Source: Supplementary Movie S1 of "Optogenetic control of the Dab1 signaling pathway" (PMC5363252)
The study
The authors built opto-Dab1, a fusion of mouse Dab1 (an intracellular adaptor protein in the Reelin pathway), the blue-light-sensitive oligomerising domain Cry2olig and a fluorescent protein. They use blue light to cluster it in cultured cells and neurons, and test its effects on signalling and cell behaviour.

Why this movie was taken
It is a local-activation experiment in COS7 cells expressing opto-Dab1-mCherry, serum-starved for 16 h in the matching figure. Left: confocal mCherry fluorescence (561 nm excitation, red), showing where opto-Dab1 is. Right: bright field of the same field. The white circle marks the spot near the cell edge (about 6.6 µm across) that is repeatedly irradiated with a 488 nm laser; it is absent from the first frame. The printed clock runs from -145 s to 400 s, 5 s per frame; negative times are taken to be before local irradiation. Scale bar 10 µm, from the matching figure.

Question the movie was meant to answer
Does local activation of opto-Dab1 near the edge of a cell change the cell edge or membrane activity, and if so where and when?

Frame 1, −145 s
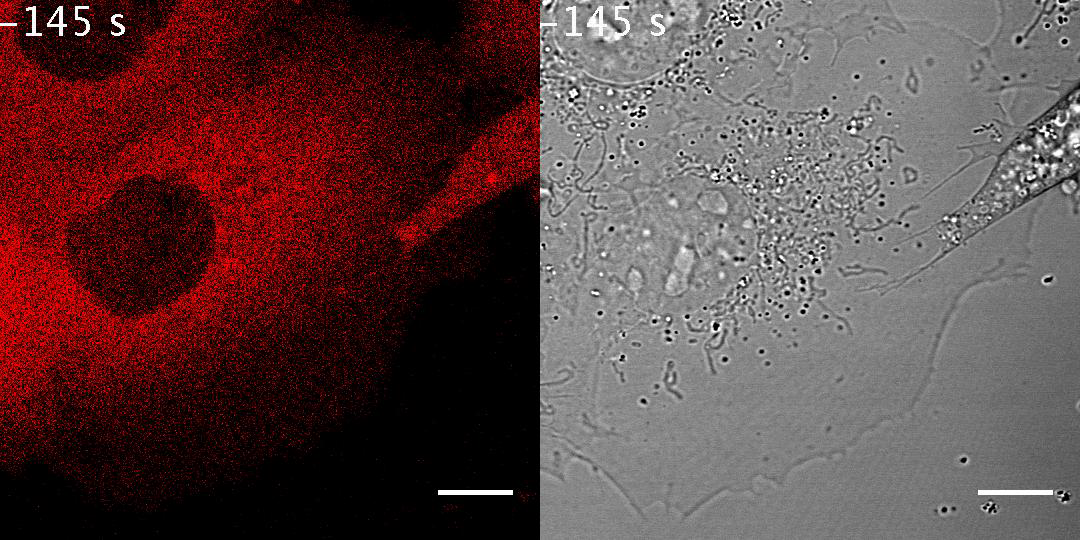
These spread COS7 cells carry opto-Dab1, which lets light stand in for Reelin. In neurons, Reelin clusters its receptors ApoER2 and VLDLR and the Dab1 bound to their tails; Src-family kinases then phosphorylate Dab1, which recruits adaptors such as Crk and Nck and activates PI3K, linking the pathway to Rap1, Rac and actin. Here Cry2olig should supply the clustering step without ligand. The experiment asks whether doing this at one spot near the edge is enough to drive local actin-based membrane activity, and whether the response stays there.

The cell is at rest, before local irradiation. Opto-Dab1 appears diffuse in the cytoplasm with no obvious clusters, as expected of mostly unassembled Cry2olig, and it is largely excluded from the nucleus. Its signal fades from the thick perinuclear region into the thin lamella, which probably reflects cell thickness rather than recruitment, and it shows no enrichment at the margin. Organelles, including threadlike ones that are probably mitochondria, crowd around the nucleus and leave the peripheral lamella nearly clear. The free edge is a thin, gently scalloped line without prominent ruffles, consistent with low protrusive drive after serum starvation, though one frame cannot show how active it is. A slender neighbouring cell also expresses the construct, and its fine processes lie against this cell's lamella.

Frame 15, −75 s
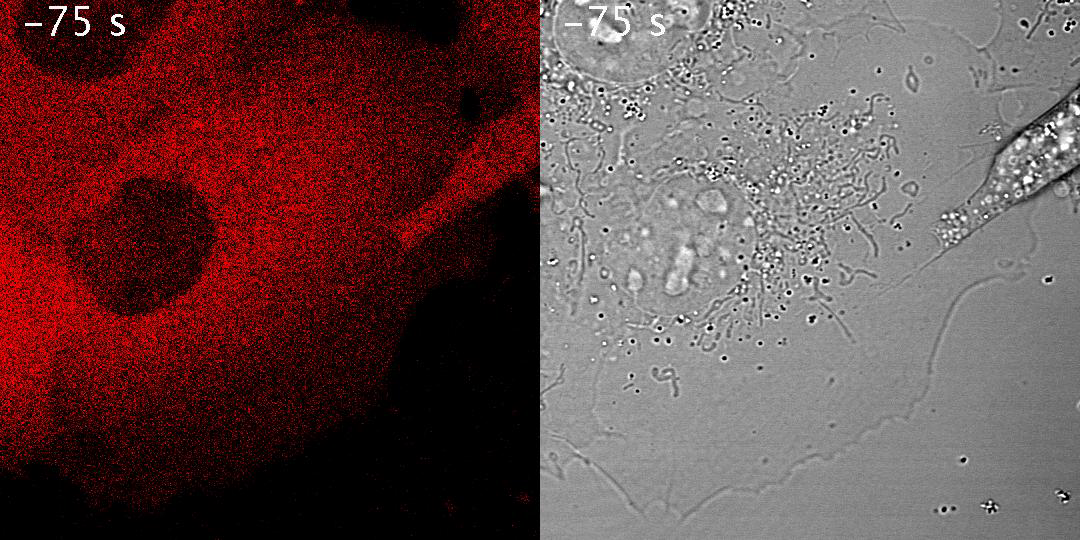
The cell stays at its unstimulated baseline. Over these 70 s the free edge of the lamella holds its position: small scallops change slightly, but there is no sustained protrusion, retraction or ruffling. This strengthens the earlier impression of low protrusive drive after serum starvation, with local actin assembly and retrograde flow or membrane tension probably near balance.

Opto-Dab1 remains diffuse, with no clusters and no build-up at the margin. Cry2 absorbs blue light, so imaging mCherry at 561 nm should leave it largely unassembled, and repeated scanning indeed causes no visible clustering here. The slightly stronger signal in the lamella comes with altered bright-field contrast, so a focus shift explains it better than recruitment.

The cell is quiet only at its edge. Inside, the threadlike organelles, probably mitochondria, bend and shift around the nucleus, and one isolated thread below it refolds, consistent with ongoing cytoskeletal transport and organelle remodelling.

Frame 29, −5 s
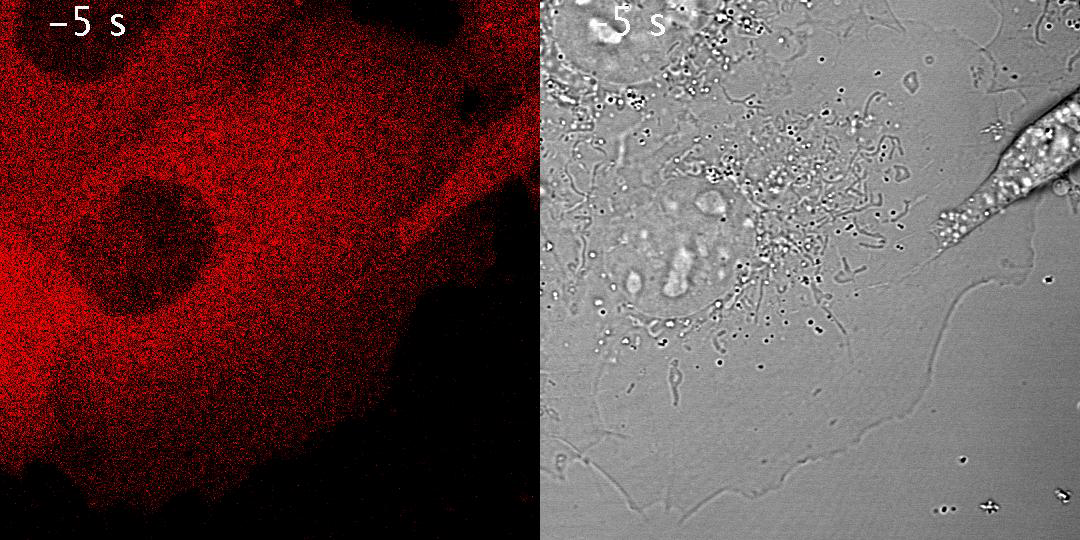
The cell reaches the end of its baseline with its edge still quiet. The free lamellar margin keeps its course, and its small scallops shift or smooth slightly without a lasting protrusion, retraction or ruffle. With about 140 s of baseline now seen, sustained ruffling or advance at the irradiated spot would stand out from this cell's own resting behaviour, though a small flutter would not.

Opto-Dab1 remains diffuse and largely outside the nucleus. The grain in its signal changes from frame to frame without persistent puncta, so there is still no sign of light-independent clustering.

Inside, transport and remodelling continue. The isolated thread below the nucleus, coiled at −75 s, opens within about 25 s into a narrow loop with a tail and then largely keeps that form, probably a mitochondrion relaxing or being pulled along microtubules. The slender neighbour's body looks slightly narrower, perhaps from mild contraction, so the quiet of this edge need not apply to every cell here.

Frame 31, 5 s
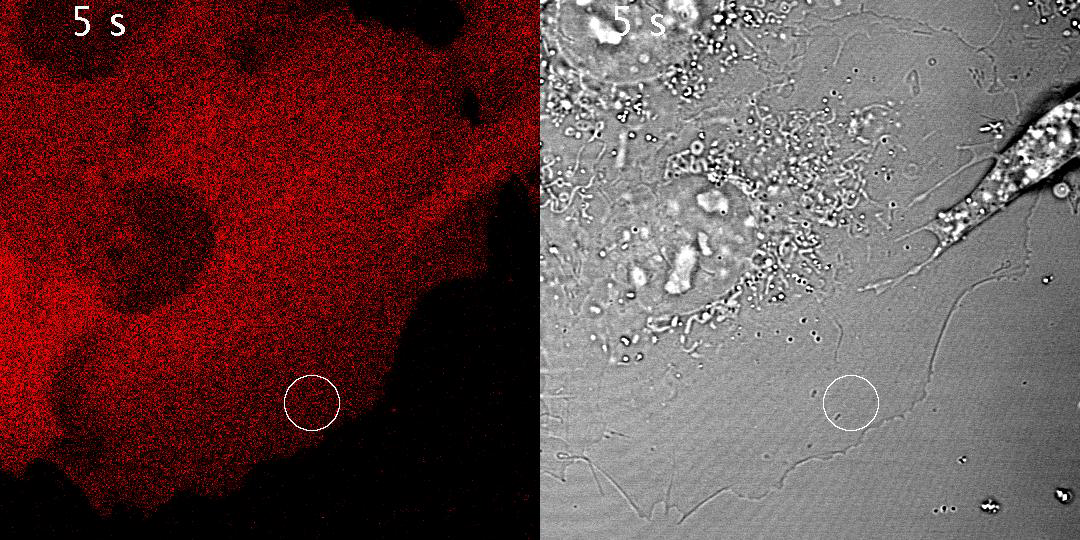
Local stimulation of opto-Dab1 has begun, but the cell has not visibly responded. The irradiated spot lies in thin lamella just behind the free edge. There, opto-Dab1 shows neither clusters nor enrichment, and the neighbouring margin keeps its scalloped course without a ruffle or advance.

This delay is expected. Cry2 absorbs blue light almost at once, but Cry2olig usually takes seconds to minutes to build visible clusters, and kinase signalling and actin assembly must follow. Freely diffusing opto-Dab1 could also leave so small a spot within seconds, so activated molecules may already be mixing with unlit ones. Small oligomers below the resolution of this noisy signal cannot be excluded.

The stronger lamellar signal and the slender neighbour's newly sharp processes appear together with changed contrast across the whole field between 0 and 5 s, so a focus shift explains them better than opto-Dab1 redistribution or process growth. The same shift obscures the looped thread, so its loss from view says nothing about organelle behaviour.

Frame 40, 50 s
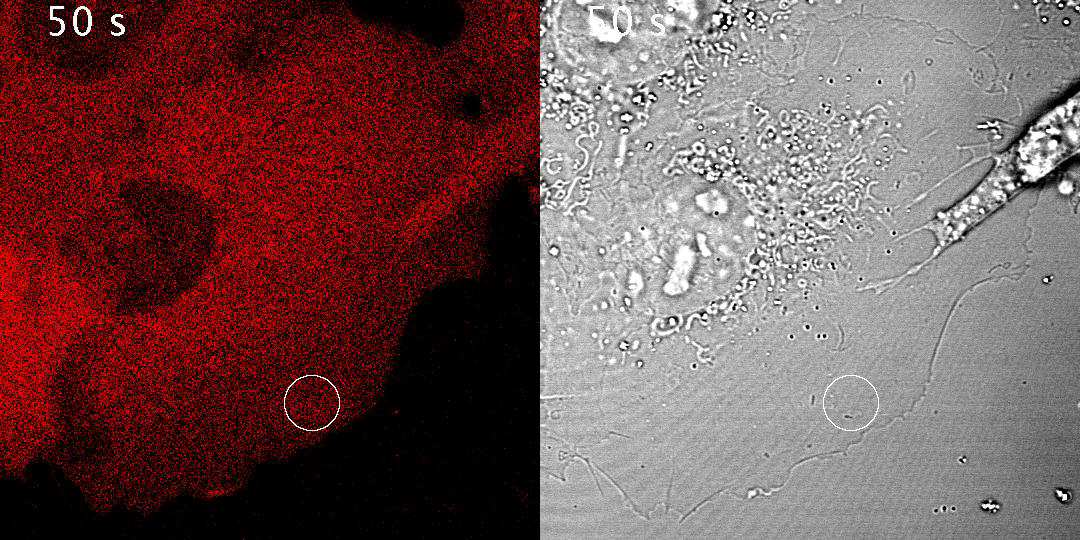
The cell begins to respond in two places: opto-Dab1 gathers at the lit spot, and a distant stretch of margin ruffles. Relative to unlit lamella of similar starting brightness, opto-Dab1 in the spot is up by about 15–20% at 20–35 s and by about a third at 50 s. The comparison lamella is affected by the same focus, and no fold lies over the spot, so this is local accumulation, probably Cry2olig oligomers that diffuse too slowly to escape or bind membrane. The rise is too diffuse to show clusters.

About 20–25 s after local irradiation began, a short stretch of the quiet margin thickens into a small ruffle, which persists to 50 s without the margin around it clearly advancing. It lies roughly 15 µm along the edge from the spot, while the margin nearest the spot keeps its scalloped outline. The timing allows opto-Dab1 signalling to drive it, probably through Src-family kinases and Rac, if activated molecules or downstream signals reached an edge more ready to ruffle. A spontaneous ruffle remains possible, although none this persistent was noted during baseline. Opto-Dab1 is brighter along the ruffle, but folded, thicker membrane would hold more cytoplasm, so this does not establish recruitment there.

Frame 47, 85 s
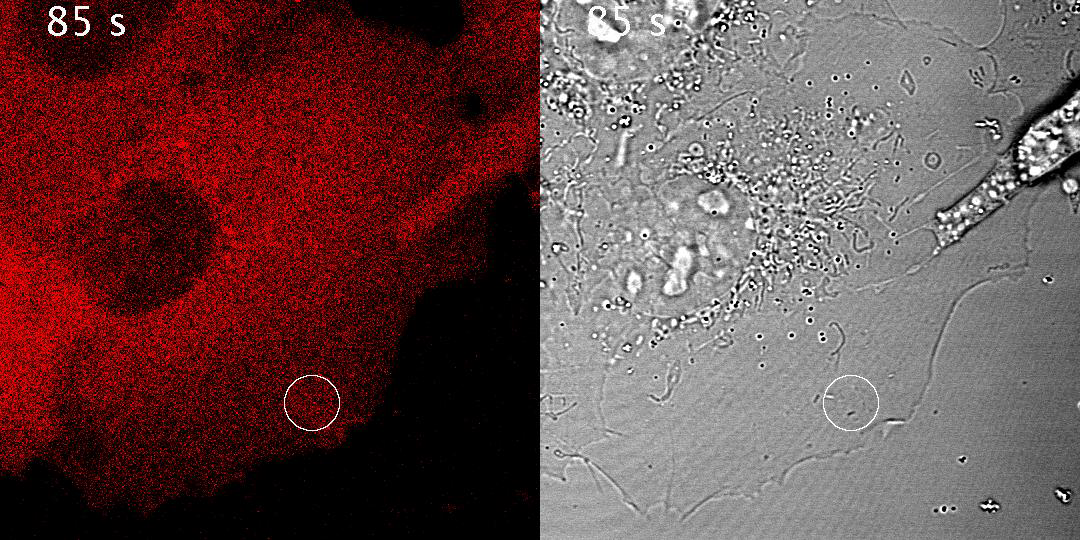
The cell's edge response now appears beside the irradiated spot. From about 60–70 s the nearest scallops smooth out and a thin sheet starts to creep outward, clear as a lens-shaped rim by 75 s. By 80 s a short, thick fold stands at one end of it, about 2 µm outside the spot, and by 85 s the sheet reaches roughly 2 µm beyond the resting margin. Much of the rest of the margin keeps its course. This location fits local opto-Dab1 signalling better than the first ruffle did, probably through Src-family kinases and Rac driving branched actin assembly that pushes and lifts the membrane. The lag of about a minute leaves time for oligomers and downstream signals to build up.

Opto-Dab1 supports that order: its excess in the spot keeps growing, to about 1.6 times the level in comparable unlit lamella by 80 s, and it was already rising before this margin moved. Discrete clusters are still not resolved, so the accumulated molecules are probably small or loosely packed oligomers. The earlier, distant ruffle shrinks from about 60 s and is gone by 75 s, so it was transient and may have been spontaneous. The looped thread below the nucleus is visible again, confirming that focus, not organelle breakdown, had hidden it.

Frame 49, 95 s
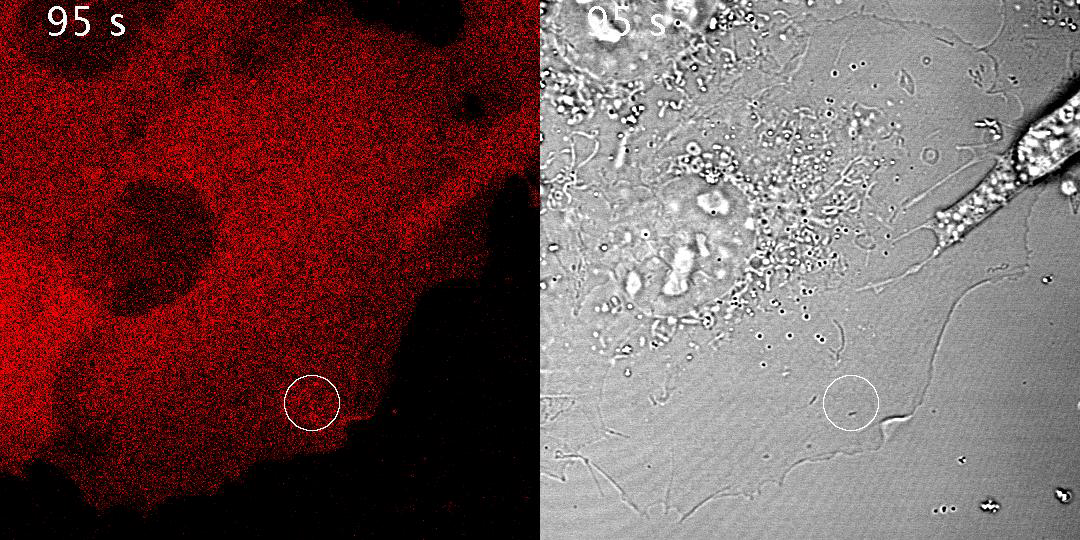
The cell is strengthening its response beside the irradiated spot, both pushing out and folding up. The small fold builds over 10 s into a ruffle about 4 µm long: at 90 s it is still slim, but by 95 s it is broader and roughly wedge-shaped. Next to it the thin sheet keeps advancing and now stands about 2.5 µm beyond the resting margin, so the edge forms a step where moving sheet meets the upright fold. Actin polymerisation is probably driving the whole stretch, extending it where the membrane stays low and lifting it where anchorage to the substrate is weak. Growth confined to this stretch supports a local drive from opto-Dab1, probably through Src-family kinases and Rac, though one event cannot exclude coincidence.

Opto-Dab1 forms a thin, brighter line along the fold at 95 s. Recruitment is possible, but doubled or thickened membrane holding more cytoplasm would look the same. The excess inside the spot persists at about 1.7 times comparable unlit lamella, where no fold explains it, though no clusters are resolved. The softened organelles and changed nuclear shadow fit another focus shift, which may exaggerate the ruffle's contrast but not its change in shape.

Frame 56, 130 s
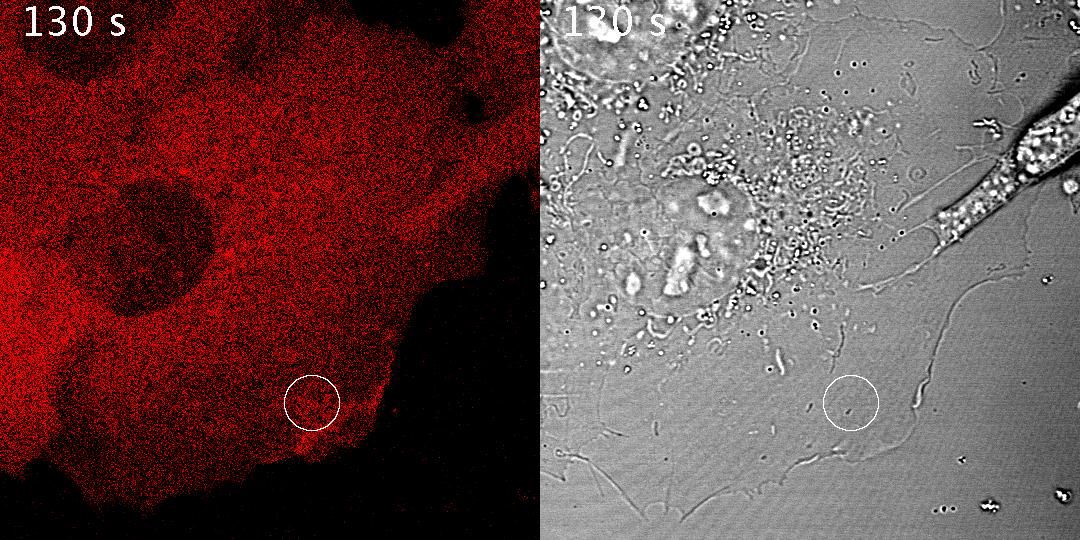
The cell folds its first sheet up and then spreads it again beside the irradiated spot. At 105–110 s almost the whole advanced stretch rises into one thick fold about 10–11 µm long, and the edge there briefly loses ground. From 115 s the fold flattens and the membrane spreads outward at roughly 3 µm/min, the pace of the first advance, until by 130 s a smooth, convex sheet lies about 3–4 µm beyond the resting margin. Ruffling then appears on either side of this sheet, including a new fold several micrometres along the edge, while more distant margin stays quiet. This sequence suggests that branched actin assembly, probably driven by Src-family kinases and Rac, keeps pushing while poor anchorage lets the sheet lift, with signals diffusing sideways from the spot.

Opto-Dab1 follows the folds, and a bright band remains behind the new edge, probably a ruffle folding back over the lamella; thicker cytoplasm could explain it without recruitment. In the spot, opto-Dab1 stays about 1.5–1.7 times above comparable unlit lamella, a plateau that persists while the folds come and go. No discrete clusters are resolved.

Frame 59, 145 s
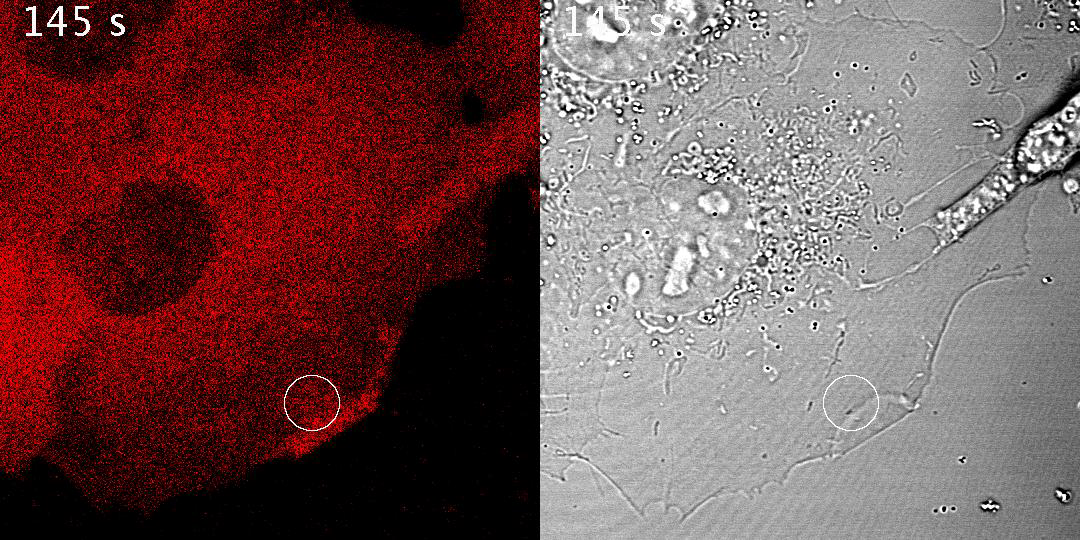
The cell's new sheet beside the irradiated spot fails to hold its ground and folds back over the lamella. At 135 s it is still thin and convex; by 140 s it reaches its greatest extent, roughly 4.5 µm beyond the resting margin, as its rim thickens and buckles. By 145 s the margin has pulled back 3–3.5 µm to a nearly straight line, while a curved flap reaches behind it to the spot. Actin probably pushed the sheet out faster than new adhesions could anchor it, so retrograde flow and membrane tension swept it rearward; the straight margin may be the hinge between two anchored points. Only about 1 µm of the advance remains. The separate fold farther along the edge shrinks, so the activity is now concentrated nearest the spot.

Opto-Dab1 brightens in a band between margin and flap, matching the overlapped membrane. Doubled cytoplasm explains this band without recruitment. The excess inside the spot was already present before the flap reached it, so it is a separate, light-linked accumulation, although clusters remain unresolved.

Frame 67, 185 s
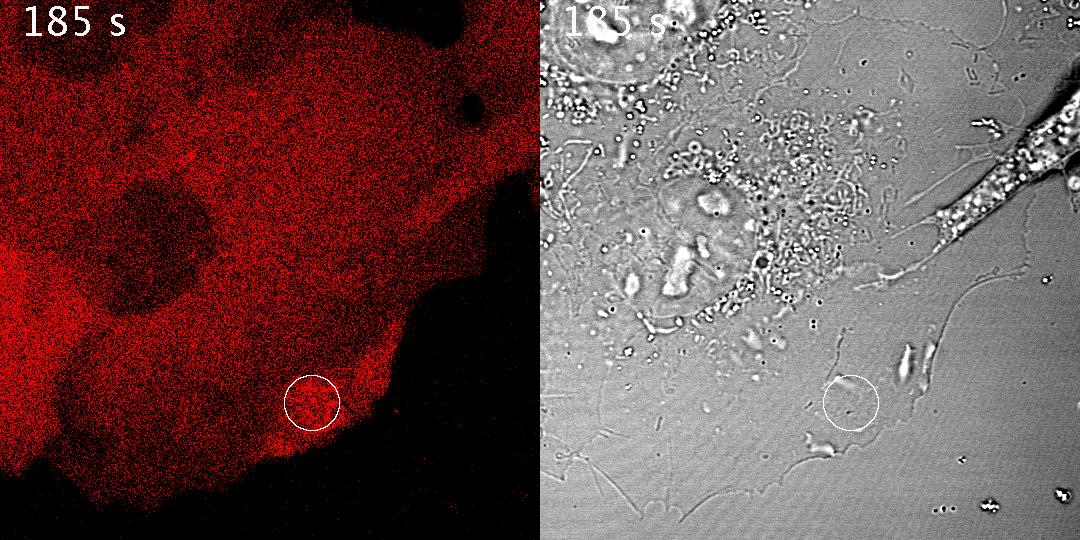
The cell now sustains ruffling on both sides of the irradiated spot. The earlier flap sweeps rearward across the spot, reaching its inner border as a faint arc by 185 s, which fits retrograde actin flow carrying unanchored membrane inward. Meanwhile folds thicken on one flank, and by 185 s two stand side by side, each about 5 µm long, while a smaller fold grows on the other flank. The margin between draws back slightly until about 175 s, becomes finely scalloped, and by 180–185 s is just starting to creep outward again. Active Rac or its upstream signals may have spread sideways, while actin or adhesions nearest the spot were temporarily spent. Hazy patches that change shape also appear over the lamella toward the nucleus, possibly folds of the upper surface.

Opto-Dab1 in the spot takes its steepest step, from about 1.7 to 2.5 times comparable unlit lamella. Flap overlap probably contributes at first, but the signal stays high after the flap has moved on, so most of the gain is probably further accumulation of Cry2olig oligomers. Its unevenness starts to recur in the same places from frame to frame, which diffusing molecules would not do, although individual clusters are not yet distinct. Signal along the flanking folds can still reflect thickness.

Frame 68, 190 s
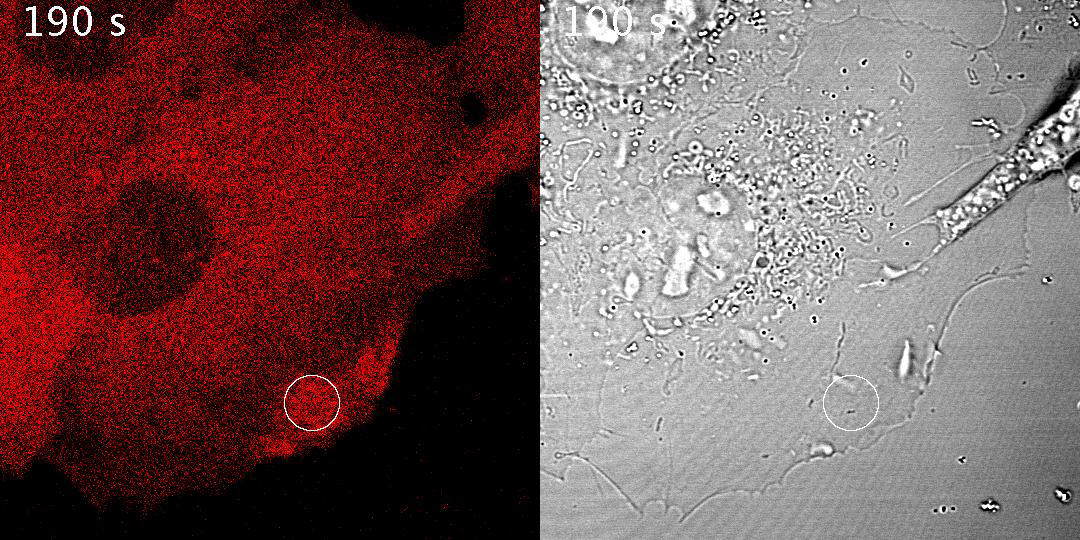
The cell keeps ruffling on both flanks of the irradiated spot and, between them, begins to push out a new thin sheet. Of the paired folds, the inner one stays about 5 µm long and stands clear behind the margin, while the outer one thins toward the edge line. The fold on the other flank becomes more compact. The scallops of the margin between smooth into a faint, gently convex rim, with a second line forming just behind it, as if a low sheet were sliding out past the old edge. Such quick turnover fits folds that rise by actin assembly and then flatten or are carried rearward where adhesion is weak, although a focus shift that sharpens the organelles and nuclear shadow may exaggerate the thinning.

Opto-Dab1 stays brighter in the spot and along both flanks, with no discrete clusters. Its persistence in the spot, still without a thick fold there, supports local accumulation.

The slender neighbour's process tip looks broader, but focus could explain this, so it is not yet evidence of a response there.

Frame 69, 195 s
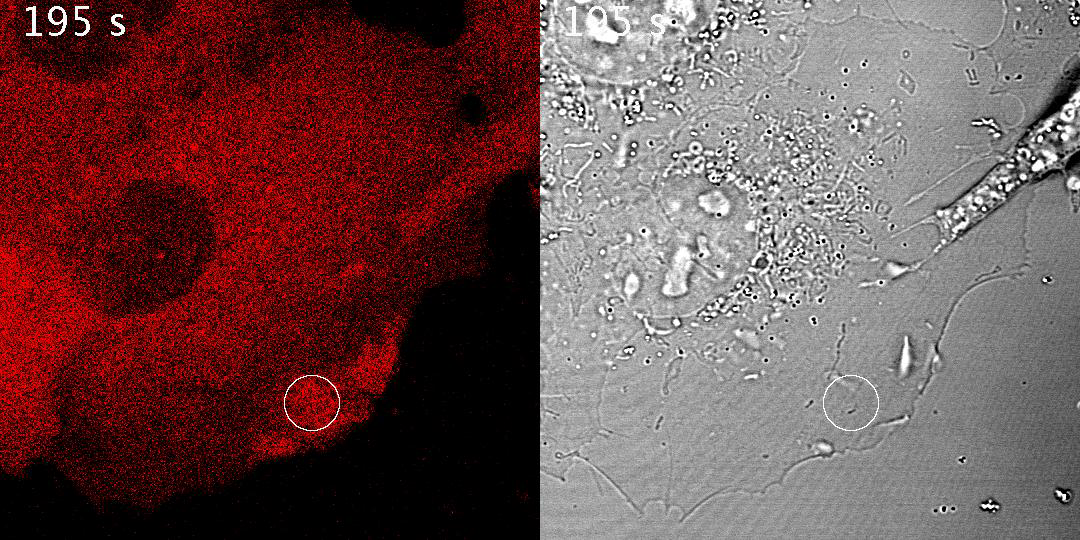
The cell both folds and extends the margin nearest the irradiated spot. Within 5 s, the inner line of this stretch thickens into a straight fold about 4 µm long, its near end within roughly 1 µm of the spot, while a faint, smooth rim lies outside it and has crept about 1.5 µm outward since 175 s. The fold is therefore membrane lifting behind or along the side of a low sheet that is still advancing, not a fold at a stationary edge. If actin or adhesions there were spent after the earlier flap, they have recovered enough for another round. Renewed protrusion here fits continuing local opto-Dab1 drive, probably through Rac-dependent actin assembly, though one frame cannot show whether the fold or the sheet will last.

On the flank, the inner of the paired folds barely changes, while the outer one gathers into a compact knot on the margin. This contrast suggests that each fold turns over separately.

Opto-Dab1 stays about 2.5 times brighter in the spot than in comparable unlit lamella, without resolved clusters. The level is steady, so this frame adds no evidence of further recruitment.

